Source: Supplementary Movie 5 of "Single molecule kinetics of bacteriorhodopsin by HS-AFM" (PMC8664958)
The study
The authors use high-speed atomic force microscopy (HS-AFM) coupled to a 520 nm green laser to follow single molecules of bacteriorhodopsin, a light-driven proton pump, in native purple membranes from Halobacterium salinarum adsorbed on mica in buffer at room temperature.

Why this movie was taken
It shows raw line-scanning data for the wild-type protein, whose reaction cycle is too fast for ordinary HS-AFM images. The tip repeats one scan line over the membrane and the lines are stacked side by side. It is a kymograph, not a picture of a membrane area: vertical is position along the line (25 nm, 150 pixels; bar 10 nm), horizontal is time (600 lines per second; bar 100 ms). Colour is surface height, with brighter presumably higher; there is no fluorescent label. The strip below marks the light: black is dark, green is laser on. The whole kymograph lasts 98.75 s; each frame shows about 1 s of it (from the scale bar). Laser intensity is not stated for this movie.

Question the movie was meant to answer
Does the height pattern along the scanned line differ between dark and green light, and if so where along the line and on what time scale?

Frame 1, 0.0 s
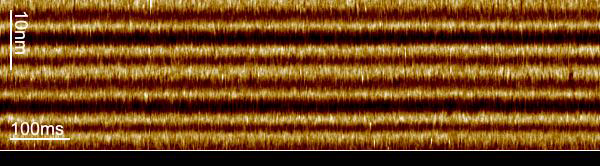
Bacteriorhodopsin is a seven-helix proton pump that packs as trimers, with lipid, into the two-dimensional crystal of the purple membrane. Each molecule holds a retinal bound to a lysine through a Schiff base. Known work shows that a green photon isomerizes this retinal from all-trans to 13-cis. The Schiff base then passes its proton toward the extracellular side and is reprotonated from the cytoplasmic side, while the cytoplasmic ends of helices E and F move outward. The wild-type protein resets in roughly 10 ms, so a line every 1.7 ms could catch the open state only for a few passes. The experiment asks whether light shifts the surface protrusions along one line; the exposed face is not stated, but is probably cytoplasmic, where the largest motion is expected.

The proteins are now in the dark and at rest. Their protrusions form ridges that hold position and height for about 1 s, with only line-to-line flicker, which is probably mostly tip noise. Deep troughs recur about every 11 nm with three ridges between them, close to the 10.7 nm expected along one axis of the 6.2 nm trimer lattice. Assigning individual ridges to particular molecules or loops remains a guess. This steady profile is the baseline for the light response.

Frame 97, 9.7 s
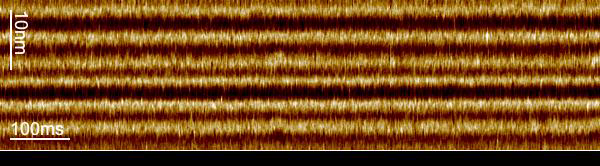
Bacteriorhodopsin stays at rest in the dark, and no ridge shows an abrupt or sustained height step like one expected from photocycle opening. The lattice as a whole slides about 2 nm along the scan line in nearly 10 s, at a steady pace. All ridges and both deep troughs move together and the repeat stays near 11 nm, so this is probably drift of the sample or scanner rather than protein motion.

The profile inside the repeat also changes slowly. The middle ridge becomes somewhat fainter and sits slightly farther from the ridge before it, with a wider trough between them. Drift across the line would probably do this, by moving the tip's path over slightly different parts of the same trimers; a gradual change in the tip could contribute. A light response will therefore have to stand out as a faster change, tied to the laser switching, against this creeping baseline.

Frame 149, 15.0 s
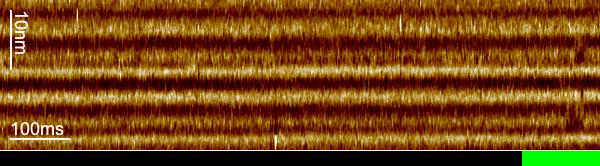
Bacteriorhodopsin receives its first green light in the last ~130 ms of this record, and the middle ridge of the repeat responds with a possible opening event. About 80 ms after the laser comes on, this ridge drops in a ragged patch lasting roughly 20–30 ms, at both places where it crosses the line, about 11 nm apart. A dip a few tens of ms long could reflect one or more photocycles moving the E–F protrusion out of the tip's path. The delay could be the wait for photons to be absorbed, but one episode cannot prove that light caused it.

Caution comes from the dark period: near 10.6 s the same ridge stood higher and shifted for about 0.3 s, also in both repeats, while the deep troughs darkened. Such synchrony suggests a transient tip or scan-path change, and this could also explain the new dip. Otherwise the lattice kept drifting and the middle ridge kept fading, before any light.

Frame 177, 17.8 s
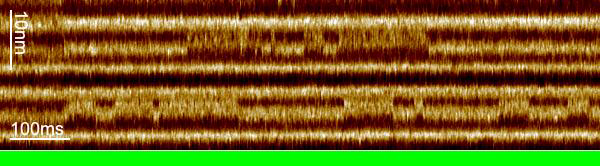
Under continued green light, individual bacteriorhodopsin molecules now switch between two surface conformations. The middle protrusion jumps about 1.5 nm toward the ridge before it, filling that trough and opening one behind, then snaps back within a few scan lines. Its first episodes after light onset were sparse and mostly lasted about 10–30 ms. Later they became frequent, some lasting over 100 ms. The two repeats now switch at different times, which corrects my earlier suspicion: a tip change cannot explain most of these events, and separate molecules are probably opening and closing.

The third ridge moves too. About 0.4 s after light onset it shifted into the deep trough for some 115 ms in one repeat, while its counterpart stayed put, and it shifted again more briefly near 17.5 s. Another protomer is probably responding along its own direction.

The motion fits outward movement of helices E and F, but the longest dwells exceed a roughly 10 ms photocycle. Repeated photon absorption or a longer-lived altered state might explain them.

One abrupt sharpening of the whole profile, about 100 ms into the current record, is probably a tip change. Return to darkness must test reversibility.

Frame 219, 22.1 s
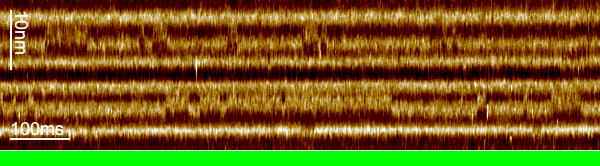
Bacteriorhodopsin keeps switching reversibly under constant green light, each molecule apparently on its own schedule. The middle protrusion flips between the same two positions in both repeats, crossing within a few scan lines, while dwells vary from about 10 ms to nearly 200 ms. One molecule now mostly rests and opens four or so times briefly, as its counterpart 11 nm away spends nearly 400 ms largely open, with short closures. Earlier in the interval the first molecule held the longer openings, so this imbalance reverses and is not a fixed difference between sites.

Irregular dwells suit stochastic photon capture and thermal relaxation. Both molecules so far stay open for 40–50 ms on average and rest for about 90 ms. At that opening rate a closed molecule would reopen within 10 ms only about one time in ten, as the rests show, so repeated re-excitation is an unlikely source of the long openings. A slow, variable closing step is more probable.

The third ridge also responds around 19–20 s, shifting into the deep trough for some 30–60 ms, away from the middle ridge. It is probably another protomer swinging outward along its own axis. The lattice drifts another 1 nm.

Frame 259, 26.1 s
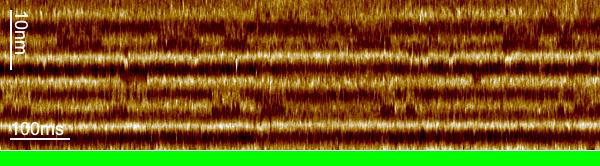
Bacteriorhodopsin keeps cycling between its rest and light-driven conformations, and no steady final state is reached under green light. The middle protrusions in the two repeats still switch independently, in steps of a few scan lines. The imbalance seen earlier has evened out: both molecules now show openings from about 10 ms to nearly 200 ms, which supports stochastic excitation rather than one unusual site.

The other protrusions now join in more clearly. The third ridge repeatedly nudges into the deep trough for only 10–20 ms. The first ridge, which had been steady, drops along its outer edge for about 40 ms in one repeat, and had dipped for about 50 ms in the other near 24 s. This would fit all three protomers of a trimer being photoactive, each moving in its own direction across the line.

The opened middle protrusion now fills its trough less fully. The lattice has drifted nearly another 1 nm along the line, so a sideways shift of the scan path is a likelier cause than a smaller protein motion.

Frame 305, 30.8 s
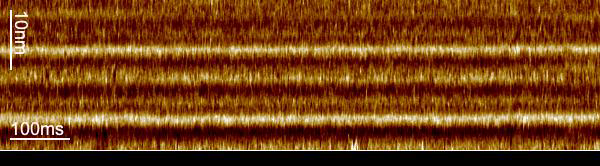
Bacteriorhodopsin stops its frequent switching when the light goes off and stays in its resting conformation, so the response is reversible and light-dependent. Both middle protrusions were still jumping during the last illuminated stretch. The final opening ended about 120 ms before darkness in one repeat and about 50 ms before in the other, so both molecules entered the dark already closed. This transition therefore cannot show how fast an open molecule relaxes. It does identify the position kept in darkness as the resting one.

For nearly 4 s afterward neither middle protrusion makes a clear two-position jump, whereas under light several occurred each second. Without photons, retinal probably stays in its ground state and helices E and F stay closed. The quiet is not complete: the first ridge of a third repeat, just entering the end of the scan line, drops out for about 15–20 ms near 30.1 and 30.6 s while its counterpart holds steady. Rare movement without green light is possible, though the line's end is a poor place to judge it. The first ridge also blurs for tens of milliseconds around 28–29 s, probably from tip noise. Drift of another 1 nm and fading of the middle ridge make late, small events harder to exclude.

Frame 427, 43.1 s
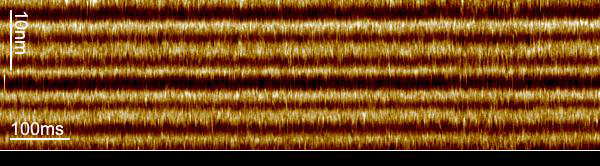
Bacteriorhodopsin stays in its resting conformation through another 12 s of darkness. No middle protrusion switches repeatedly between two positions, which strengthens the case that the frequent switching required photons.

What changes is probably which row of trimers the tip crosses. At 31.65 s the deep trough behind the brightest ridge fills into a broad band in both repeats, within tens of milliseconds. A second ridge then separates slowly, and at about 42.3 s the full pattern returns over roughly 100 ms: three crisp ridges and a very deep trough about every 11–12 nm. The brightest ridge persists throughout, but the deep trough now lies about half a repeat from its former, drift-corrected place. Neighbouring rows in a hexagonal trimer lattice are offset by half a repeat along this axis, so the scan line has probably drifted sideways onto the next row. The molecules now under the tip are then different ones.

Near 36.3 s the broad band brightens beside the bright ridge for about 70–80 ms in one repeat only; loosely bound material or one moving molecule could do this. Spikes lasting a line or so entered the deep troughs around 37–41 s, often in both repeats together, so they are probably tip or feedback disturbances. The clearer profile is a better baseline for another light exposure.

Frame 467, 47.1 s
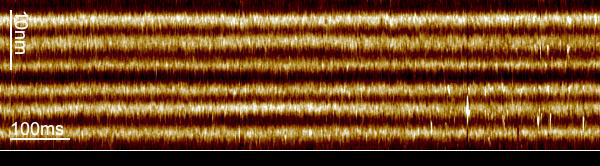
Bacteriorhodopsin stays in its resting conformation in continued darkness, with no reversible two-position switching of single molecules like that seen under green light.

The one abrupt change comes near 44.4 s, when the middle protrusion narrows and sharpens on the side nearer the ridge before it, widening the trough behind. That direction resembles the light-driven opening, but both repeats change together within tens of milliseconds, neighbouring ridges shift slightly too, and much of the new profile persists. A small jump in the scan path or a tip change is therefore much likelier than two molecules opening in step without photons.

Brief bright spikes, lasting one to a few lines, cluster for about half a second around 45–46 s and return near the end of this record. They appear in troughs and on ridge flanks of both repeats, though not always together. Unstable tip contact or loosely bound material is probable; very short spontaneous loop movements cannot be excluded.

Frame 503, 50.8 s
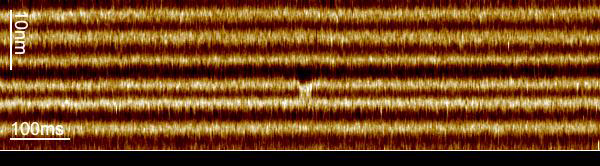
One bacteriorhodopsin molecule now makes a brief, reversible move in darkness, while its neighbours stay at rest. The first protrusion after the deep trough shifts about 1–2 nm toward the middle one, bridging the narrow trough between them and extending the deep trough behind it. It returns after roughly 20 ms, or about a dozen scan lines. Its counterpart 11 nm away and the other ridges do not follow, so a tip or scan-path jump is unlikely.

The sharp edges and duration resemble the short light-driven openings, so this is probably a real conformational change. Stray photons, perhaps from the AFM's own detection laser, could have triggered a photocycle; a thermal fluctuation or a push from the tip is also possible. It is the clearest sign so far that the green laser greatly raises the frequency of such moves, but rare ones occur without it.

Otherwise the spikes mostly subside and the lattice drifts by a little under 1 nm.

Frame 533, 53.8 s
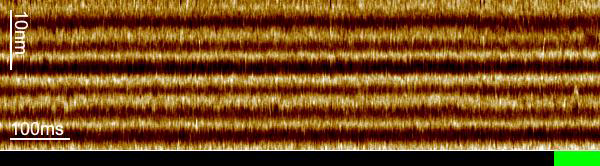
Bacteriorhodopsin begins its second light response in the last ~75 ms of this record, when the green laser comes on. About 35–40 ms later, the middle protrusion of one repeat jumps 1–2 nm toward the ridge before it, bridging that trough and deepening the one behind, then returns after about 10 ms. Its counterpart 11 nm away does not copy this jump but breaks up some 10–20 ms later, perhaps as its own opening. The direction matches the first illumination, and the duration fits roughly one photocycle with outward E–F movement. The short wait could be the time to absorb a photon, though events this early cannot yet establish a rate.

In the preceding darkness neither middle protrusion makes a comparable clean jump. At about 53.15 s, however, the first ridge of a third repeat, at the very end of the scan line, drops by more than half for about 20–25 ms and returns, while its counterpart stays bright. This is probably another rare movement without green light, though only part of that ridge is in view. The middle protrusion otherwise broadens and wanders slightly in both repeats together, so scan-path drift or tip change is likelier than protein motion there. The lattice also drifts a little under 1 nm.

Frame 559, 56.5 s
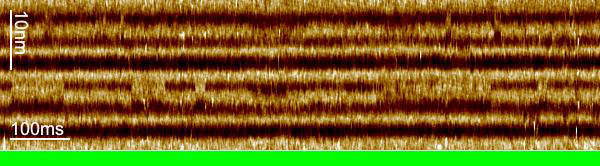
Bacteriorhodopsin is now in a full second light response, and neighbouring molecules again behave independently. The middle protrusion in the later repeat makes its first long opening about 260 ms after laser onset, lasting about 60 ms. It then flips between its two positions, with openings from about 15 to 200 ms. One stretch near 55 s stays mostly open for about half a second, with a short closure and streaky flicker between positions. That texture supports repeated re-excitation with closures barely resolved, rather than one very slow photocycle, though a slowed intermediate is not excluded.

Its counterpart 11 nm away mostly rests, making only scattered, partial moves of about 10–40 ms. Chance or a less favourable tip path could explain the imbalance.

Near 55.5 s the adjacent third ridge drops for about 100 ms just as the middle protrusion closes, perhaps another protomer responding; one coincidence cannot show coupling. A later roughly 60 ms shift of the middle protrusion in the opposite direction has a fainter parallel in the other repeat, so a scan-path or tip disturbance is likelier.

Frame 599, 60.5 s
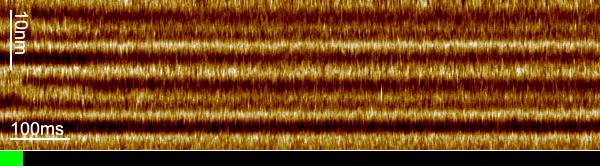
Bacteriorhodopsin leaves its second illumination with two molecules caught open, giving the relaxation test that the first light-off could not. The middle protrusion of the later repeat had been open for about 140 ms and returned within a few milliseconds of the laser going off; its counterpart 11 nm away, open for only about 10 ms, closed roughly 10–15 ms after. Neither reopened, so opening stops with the light. The counterpart's openings rarely exceed 30 ms anyway, so its closure says little about long dwells. The later molecule's prompt closure would fit one last short photocycle after re-excitation, but a single closure could be chance.

Under light, the later molecule kept opening for about 10–200 ms, once resting for some 400 ms, while its counterpart still made mostly 10–40 ms openings. An imbalance this persistent makes a local or tip-path difference likelier than chance. The third ridge dipped for roughly 40–60 ms while the middle one stayed closed, so the two can move separately.

In darkness, the middle protrusions fade and shift over 100–200 ms in both repeats. A shift in scan path, perhaps from loss of laser heating, is likelier than slow protein relaxation, although the first light-off was not followed by so prompt a fade.

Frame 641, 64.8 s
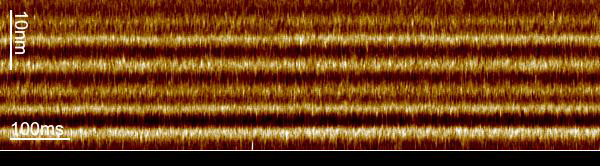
Bacteriorhodopsin stays in its resting conformation for about 5 s after the laser goes off. Neither middle protrusion makes a clean two-position jump, so the second illumination also ends in a stable closed state. Occasional bright spikes last only a line or so and are probably tip or feedback disturbances.

The middle protrusions, faded since just after light-off, regain contrast about 2 s into darkness. The recovery takes roughly 100 ms, occurs in both repeats together, and comes as the deep trough and neighbouring ridges also sharpen. A change in scan path or tip contact is therefore likelier than two molecules refolding in step. Because no light change accompanies it, the earlier fade need not come from loss of laser heating, though slow thermal settling remains possible. Dark adaptation of retinal, known to take many minutes, is too slow to explain it.

The lattice drifts about 1 nm along the line, leaving a steadier dark baseline.

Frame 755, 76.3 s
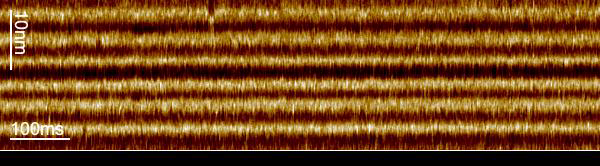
Bacteriorhodopsin stays in its resting conformation through another 11.5 s of darkness, with no sustained switching between two positions like that seen under green light. The closed state after the second illumination therefore lasts at least 15 s.

The larger change is probably in which row of trimers the tip samples. At 65.5 s most protrusions blur within tens of milliseconds, and the deep trough fills in one repeat while its counterpart stays clear. At 71.5 s crisp ridges and very deep troughs return almost as fast, with spikes clustered around the recovery. The same sequence ran between 31.6 and 42.3 s, again with one bright ridge persisting and the deep trough displaced by about half a repeat, so steady sideways drift onto the next row explains it better than many proteins reshaping. The end of the line lags: the later repeat's third ridge stays blurred until 73.25 s, then stands up within about 10–20 ms, is extra bright for some 80 ms, and stays. One protomer regaining its shape, or a contaminant leaving, could do this.

In the current record, the first ridge of the earlier repeat, at the start of the line, shifts about 1 nm toward the middle ridge for only some 8 ms, while its counterpart stays still. Direction and place match the dark event at 50.7 s, so this is probably another rare opening.

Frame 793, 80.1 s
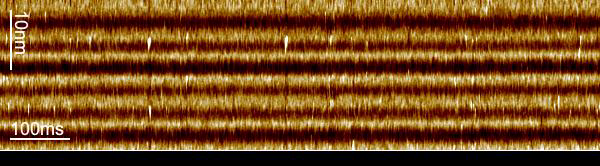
Bacteriorhodopsin stays in its resting conformation through nearly 4 s more of darkness, and no protrusion settles into the alternative position seen under green light. The lattice drifts a little under 1 nm along the line, at its earlier slow pace.

Bright spikes return about 1 s into the interval and persist, mostly lasting one to a few lines. They favour the trough between the middle and third ridges in both repeats. Some occur in the two repeats on the same pass, including one in the current record; others hit only one. Shared spikes point to a tip or feedback disturbance, perhaps where the tip descends from the middle ridge. This recurring site could also reflect a flexible loop or lipid catching the tip, so the single-repeat spikes remain ambiguous.

The third ridge of the later repeat also dips for about 5–10 ms near 79 s without its counterpart. This resembles the doubtful dark event noted earlier, but is too brief to score as an opening.

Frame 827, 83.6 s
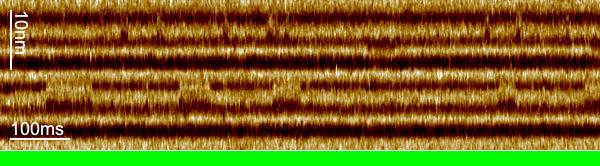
Bacteriorhodopsin enters its third light response after about 20 s of mostly quiet darkness, so switching has followed every laser-on period. About 80–90 ms after onset, the middle protrusion of the later repeat opens for about 10 ms. It then jumps repeatedly toward the ridge before it, with openings from under 10 to about 120 ms. Transitions take only a few scan lines while dwells vary widely, as expected for random photon capture and random closing.

Its counterpart 11 nm away again makes mostly partial 10–25 ms moves, with one opening near 60 ms. The same imbalance marked the second illumination, although the scan line has probably moved onto another row since, so these are likely different molecules. Its return at the same position along the line points to how the tip path crosses the two trimers, for example a slight tilt to the lattice, more than to an unusual molecule. Some openings overlap, but starts and ends differ, so coupling is not shown.

The third ridge drops for about 20 ms in the later repeat while the middle one is open, and its flank recedes for about 45 ms in the other, probably another protomer responding. The spikes fade only about half a second into light, yet openings continue, so spikes do not cause them.

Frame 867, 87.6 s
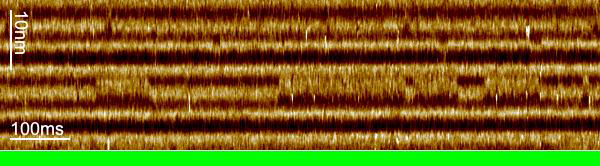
Bacteriorhodopsin keeps cycling under green light, and the same molecule shows both its longest openings and long rests. The later repeat's middle protrusion opens for about 10–160 ms, mostly rests for nearly half a second around 85 s, then opens for about 300 ms in the current record, broken by one closure of roughly 10 ms. Position changes still take only a few scan lines.

During this illumination it has stayed open for about 50 ms on average and rested for about 115 ms, with both spreads close to what one random step each would give. At that opening rate a closed molecule would reopen within 10 ms less than one time in ten, and short rests are no commoner than that. Re-excitation therefore cannot stitch many 10 ms cycles into the long openings. An open intermediate of variable lifetime, perhaps slowed at reprotonation, fits better; in whole cells, the wild-type pump current decays after light-off with a slow phase near 27 ms (PMC3760879).

The counterpart opens often but only for about 5–30 ms, so the site or tip-path imbalance persists. Its third ridge drops for about 20 ms near 84.5 s, probably another protomer responding. Spikes return in both states without setting the dwells, and the lattice drifts about 1 nm.

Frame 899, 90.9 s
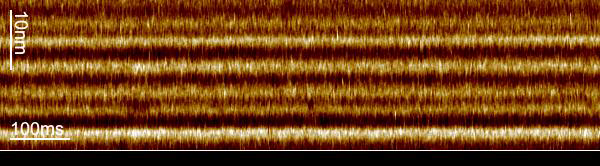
Bacteriorhodopsin becomes mostly quiet after the third illumination ends, but single molecules still move in darkness. Under the last green light, the later repeat's middle protrusion opens once for about 65 ms and closes about 225 ms before light-off. Its counterpart's last moves also end before light-off, so this transition cannot test relaxation.

About 1 s into darkness, the same middle protrusion jumps toward the ridge before it for about 55 ms, then snaps back. Its counterpart stays closed, making a tip jump unlikely. Stray photons, perhaps from the AFM detection laser, or thermal opening could be responsible. Its length matches the 50 ms average opening under light. Since dark openings are rare, re-excitation within 55 ms is improbable, which favours a variable open-state lifetime over repeated excitation.

Other protrusions of that repeat move too. About 0.4 s into darkness its first ridge drops for roughly 13 ms with its counterpart steady. Some 650 ms after the long opening, its third ridge drops for about 35 ms and dips briefly again 0.3 s later, perhaps another protomer opening. That ridge had already dimmed, so a tip-path effect remains possible. The lattice drifts a little under 1 nm.

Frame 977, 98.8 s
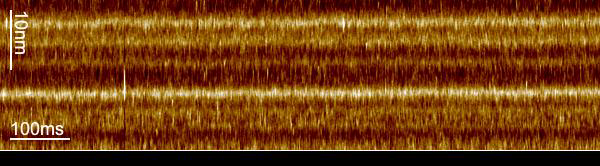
Bacteriorhodopsin stays in its resting conformation through the final 8 s of darkness, with no visible two-position switching. Near 92.9 s, the third ridge of the later repeat brightens within a few scan lines and stays bright, matching its counterpart. That ridge had dimmed earlier, so one protomer may have regained its usual surface shape, but a local tip or lipid effect is equally possible.

The deep troughs then fill, gradually from about 95 s in the earlier repeat and abruptly at 95.7 s in the later one. By the end, one sharp ridge recurs about every 12 nm beside a broad, blurred band, the profile also seen after 31.6 and 65.5 s. Drift along the line roughly doubles to about 2 nm in 4 s. The scan line is probably drifting between rows of trimers for a third time, so proteins reshaping together is unlikely.

Over the whole movie, frequent switching accompanied all three light periods, mainly at the middle protrusion, with openings from about 10 to 300 ms. Brief drops of a protrusion were more than 40 times as frequent under light as in darkness, where they were rare but not absent. Openings averaged 40–60 ms at sites with full-sized jumps, longer than a roughly 10–15 ms photocycle; why they last so long remains unresolved.

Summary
Bacteriorhodopsin packs as trimers in the purple membrane. From other work, green light isomerizes its retinal, a proton crosses the membrane, and helices E and F swing outward before resetting. Here, dark protrusions held a steady profile repeating every 11 nm or so (0.0 s). Under green light, from 15.7 to 27.0 s, single protrusions flipped reversibly between two positions, with neighbouring trimers switching independently. Switching stopped in darkness and returned in two further light periods, 54.1–59.8 s and 80.6–88.3 s. The movement probably reports E–F opening and closing; the exposed face is not stated for this movie, but is probably cytoplasmic. Rare, brief moves also occurred in darkness, most clearly near 50.7 and 89.3 s. Slow and sudden changes shared by both repeats ran in the same order three times (from 31.6, 65.5 and about 95 s). They probably reflect the scan line drifting onto the next row of trimers, so each light period likely sampled different molecules.

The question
Yes, the profile differs between dark and light. The change is concentrated at the middle protrusion of each repeat, which jumps about 1.5 nm toward the ridge before it; the first and third ridges move less often. Switching appears about 40–90 ms after light onset. Each jump takes only a few scan lines (several milliseconds), while openings last about 10–300 ms. At sites with full-sized jumps, openings average 40–60 ms and rests about 100 ms. Compare 26.1 s (light) with 0.0 and 76.3 s (dark); 53.8 s shows an onset. The movie answers clearly where and whether the profile changes, and gives typical dwell times. Only one long opening was caught by a light-off (it closed within milliseconds), and unstated intensity, 1.7 ms sampling and a drifting scan path prevent firm rate constants or assignment to helices.

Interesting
1. Many openings far outlast a roughly 10–15 ms photocycle. Closed molecules mostly wait about 100 ms before reopening, too long for re-excitation to join many short cycles, and a single dark opening lasted about 55 ms. An open intermediate of variable lifetime is therefore likelier; one site with many short closures in the second illumination is a possible exception. Varying green intensity would test this: re-excitation predicts longer dwells in brighter light. Single short flashes would show intrinsic lifetimes, and added blue light should shorten dwells spent in the M intermediate.

2. In the second and third illuminations, one site made long openings (mean 50–60 ms) while its counterpart made mostly short, partial ones (12–14 ms). Because the molecules had probably changed between them, the repeated imbalance suggests a tip path tilted to the lattice, though local lipid or protein differences remain possible. Imaging the same trimers in two dimensions and rescanning them along several offset lines could distinguish these.

3. Single molecules moved without green light, for about 20 ms (50.7 s) and 55 ms (89.3 s), with several shorter drops elsewhere. These are probably real conformational changes, triggered by stray light, heat or the tip; the trigger is unknown. Long dark records with varied detection-laser power, wavelength and tapping force, plus retinal-free membranes, would test this.

